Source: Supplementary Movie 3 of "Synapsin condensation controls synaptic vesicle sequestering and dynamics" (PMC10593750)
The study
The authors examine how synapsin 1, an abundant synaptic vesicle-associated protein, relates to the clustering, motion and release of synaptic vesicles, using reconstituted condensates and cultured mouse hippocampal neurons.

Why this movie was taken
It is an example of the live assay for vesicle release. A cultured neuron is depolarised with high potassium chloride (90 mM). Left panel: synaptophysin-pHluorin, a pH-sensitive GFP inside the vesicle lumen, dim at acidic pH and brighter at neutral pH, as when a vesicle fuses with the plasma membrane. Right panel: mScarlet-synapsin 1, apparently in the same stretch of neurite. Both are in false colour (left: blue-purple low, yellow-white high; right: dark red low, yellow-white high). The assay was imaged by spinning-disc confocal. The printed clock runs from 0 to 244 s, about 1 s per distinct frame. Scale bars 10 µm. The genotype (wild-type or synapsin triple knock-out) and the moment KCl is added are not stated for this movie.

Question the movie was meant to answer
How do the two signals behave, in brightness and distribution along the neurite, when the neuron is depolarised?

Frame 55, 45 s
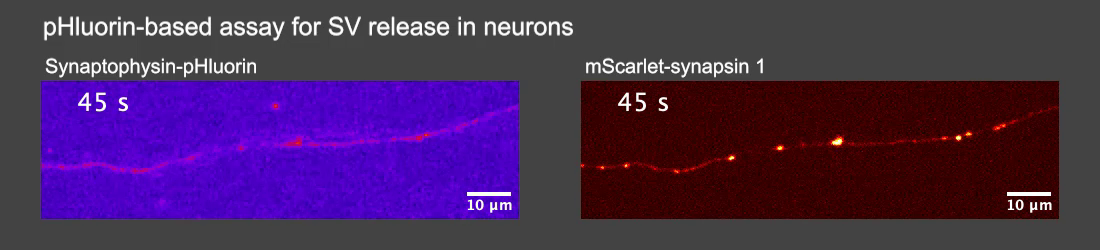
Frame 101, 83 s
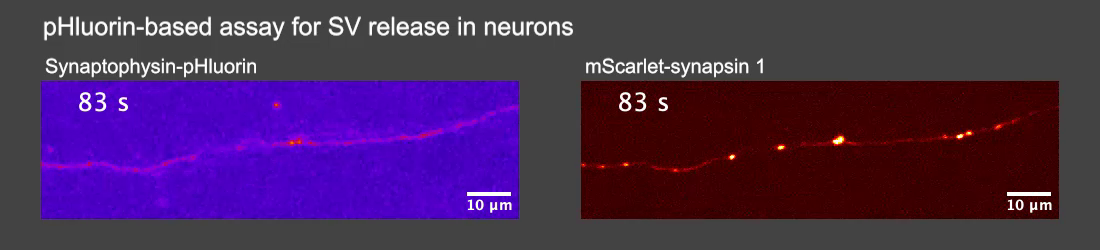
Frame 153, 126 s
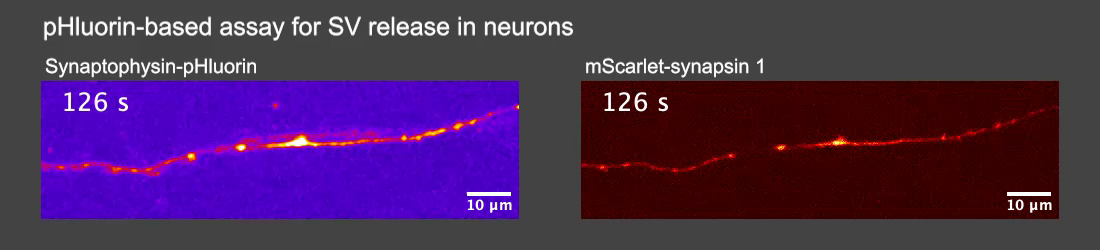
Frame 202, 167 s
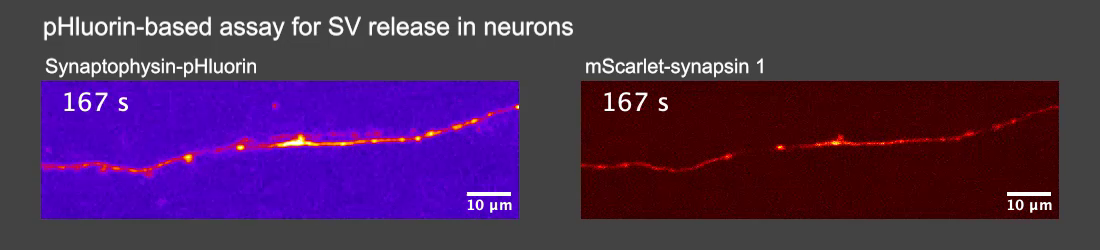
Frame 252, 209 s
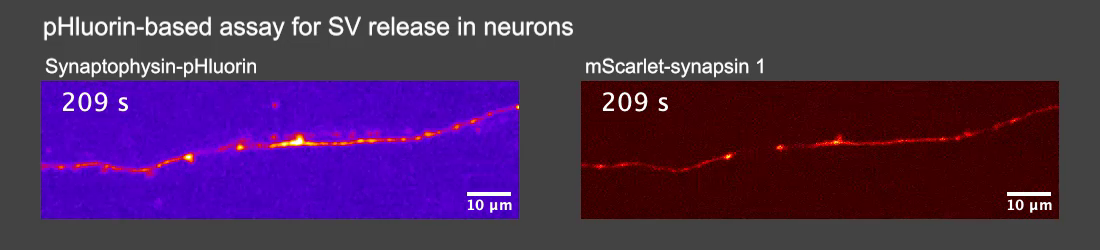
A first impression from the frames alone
Two-phase pHluorin response: early transient at discrete boutons, then a second, shaft-wide rise about 25 s later. Frames show: small boutons in this segment are bright at 97 s, clearly dimmer at 104 to 118 s, and by 125 to 126 s the whole segment, shaft included, is brighter than before. The largest cluster and the closely spaced boutons do not fade this way. The notes describe one release response and miss the second phase. Established: pHluorin falls when retrieved membrane reacidifies or exposed reporter spreads. Inference: small boutons may empty a limited ready pool and partly recover, and a second process then exposes more reporter. Candidates are reserve or dispersed vesicles fusing along the shaft, loss of vesicle acidity, or a second step in potassium as the solution mixes. The second phase overlaps the brightening of the main shaft and the neighbouring process, so a shared cause such as solution exchange or focus is possible.

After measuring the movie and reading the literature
Second neurite mixed into apparent release wave
After potassium is added a few boutons light up and partly dim, and the abrupt second brightening about 25 seconds later comes, in most but not all of this stretch, from a second synapsin-poor fibre lying alongside, on top of a smaller, mostly gradual brightening of the axon itself.

Limits first: this is one axon in one movie, without raw data, a potassium marker, a second focal plane or a repeat, so cause cannot be tested.

Depolarisation makes boutons release vesicles, seen as synaptophysin-pHluorin brightening from 90-96 s at responding sites. The first reader saw left-hand boutons flash and fade, then the whole segment brighten, and proposed two phases in one axon. The brightening is real; the single-axon reading is not supported.

The early transient is narrower than described. Three of 11 boutons fade by more than 2 baseline SD, all in this stretch, but only two of 11 fade and recover, and the second process lies close to both. The largest cluster is partly saturated, so its steadiness is poorly testable.

At 117-123 s a second line beside the axon brightens abruptly at 8 of 8 strips measured, below the axon on the left and above it on the right. It was faint before stimulation and carries little mScarlet-synapsin, although 2 of 10 strips gain a little red. Off-axis spots, background and mScarlet width do not change, which argues against illumination or a general focus shift; a depth change of that process alone remains possible.

Separating the two lines gives a mixed answer in the left stretch. The neighbour gains more than the axon in 12 of 16 blocks, and 8 of 16 axon blocks gain 3 units or less. An injected on-axis step is returned to the axon, so the fit could have found one. But the axon gains 13 or more in 6 blocks and more than the neighbour in 4, and its far edge exceeds baseline variation in 9 of 16. The axon therefore does brighten, in places gradually from about 103 s without a dip.

Gradual shaft filling resembles spread of exposed reporter. Beside the large cluster it begins later with distance, clearly in the nearest 8 bins (r=0.95), less so in all 13 (0.71). Diffusion values roughly fit, and escape into the axon is known, though others find sypHy largely confined to boutons. Fusion along the shaft is not excluded.

Why the second process is late is unknown: a second potassium step, a late dendritic or thin-axon response, or depth. The paper shows only before and after measurements. The practical lesson is that a line region here can record two processes as one biphasic response.

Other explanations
A. A second step in potassium during manual addition and mixing, acting on both neurites: about 35% as a contributor, compatible with the main reading. For: solution is added to the dish; the two recovering boutons (x=20, 150) and block x=128-140 turn up near the neighbour's step. Against: 8 of 16 left axon blocks gain 3 or less then. Not testable here.
B. A second release phase of the same axon: about 20% as main cause. For: axon gain of 13 or more in 6 of 16 blocks; away-edge gain in 9 of 16. Against: only 2 of 11 boutons fade and recover; x=90-100 climbs from about 103 s with no dip; neighbour gain is larger in 12 of 16.
C. Depth change of the second process: about 10%. For: it starts dim and blurred; width fits were too unstable to test this. Against: spots, background and mScarlet width unchanged; a 3-4 fold step in about 3 s with no like event in baseline.
D. Loss of vesicle acidity: about 5%. Against: on-axis signal jumps from 51 to 79 in the last frame; if that is the NH4Cl of the Methods (inference), acidic reporter remained.
E. Display or compression artefact: under 3%.
(A can act together with the others; the figures are not exclusive.)

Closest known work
Nearest: PMC4598626 (Gimber 2015; opened). Same: after exocytosis a small bouton decrease accompanies an axonal increase of pHluorin-tagged vesicle protein. Differs: Syb2 in that passage, at least 80% stays in the bouton, no second neurite. Left as new: only the late step of a synapsin-poor process, in one example. 
PMC5974336 (opened): synaptophysin-SEP spreads at 0.17-0.19 µm²/s; single vesicles, short range. 
PMC6533288 (opened): sypHy almost exclusively in bouton-like areas, limited diffusion; speaks against easy long-range spread, though not at 90 mM KCl. 
PMC6598641 (opened): SypHy clearance by lateral movement at ribbon synapses. 
PMC11087054 (opened): fast and slow reserve pools by FM dye, electrical stimulation. 
PMC9795003 (opened): calcium delays between regions of one neuron, with figures of fractions of a second; too short for a 25 s lag.

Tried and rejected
Whole-axon intensity alone (mixes two lines); illumination step (spots and background flat); Gaussian width of the neighbour as a focus test (unstable); the earlier claim that the outer-left axon is flat throughout (false at x=16-25) and that the front correlation is 0.95 (true of 8 chosen bins only; 0.71 for all 13); same-neuron calcium delay; searches for a delayed neighbouring or dendritic pHluorin response and KCl beading gave no match.

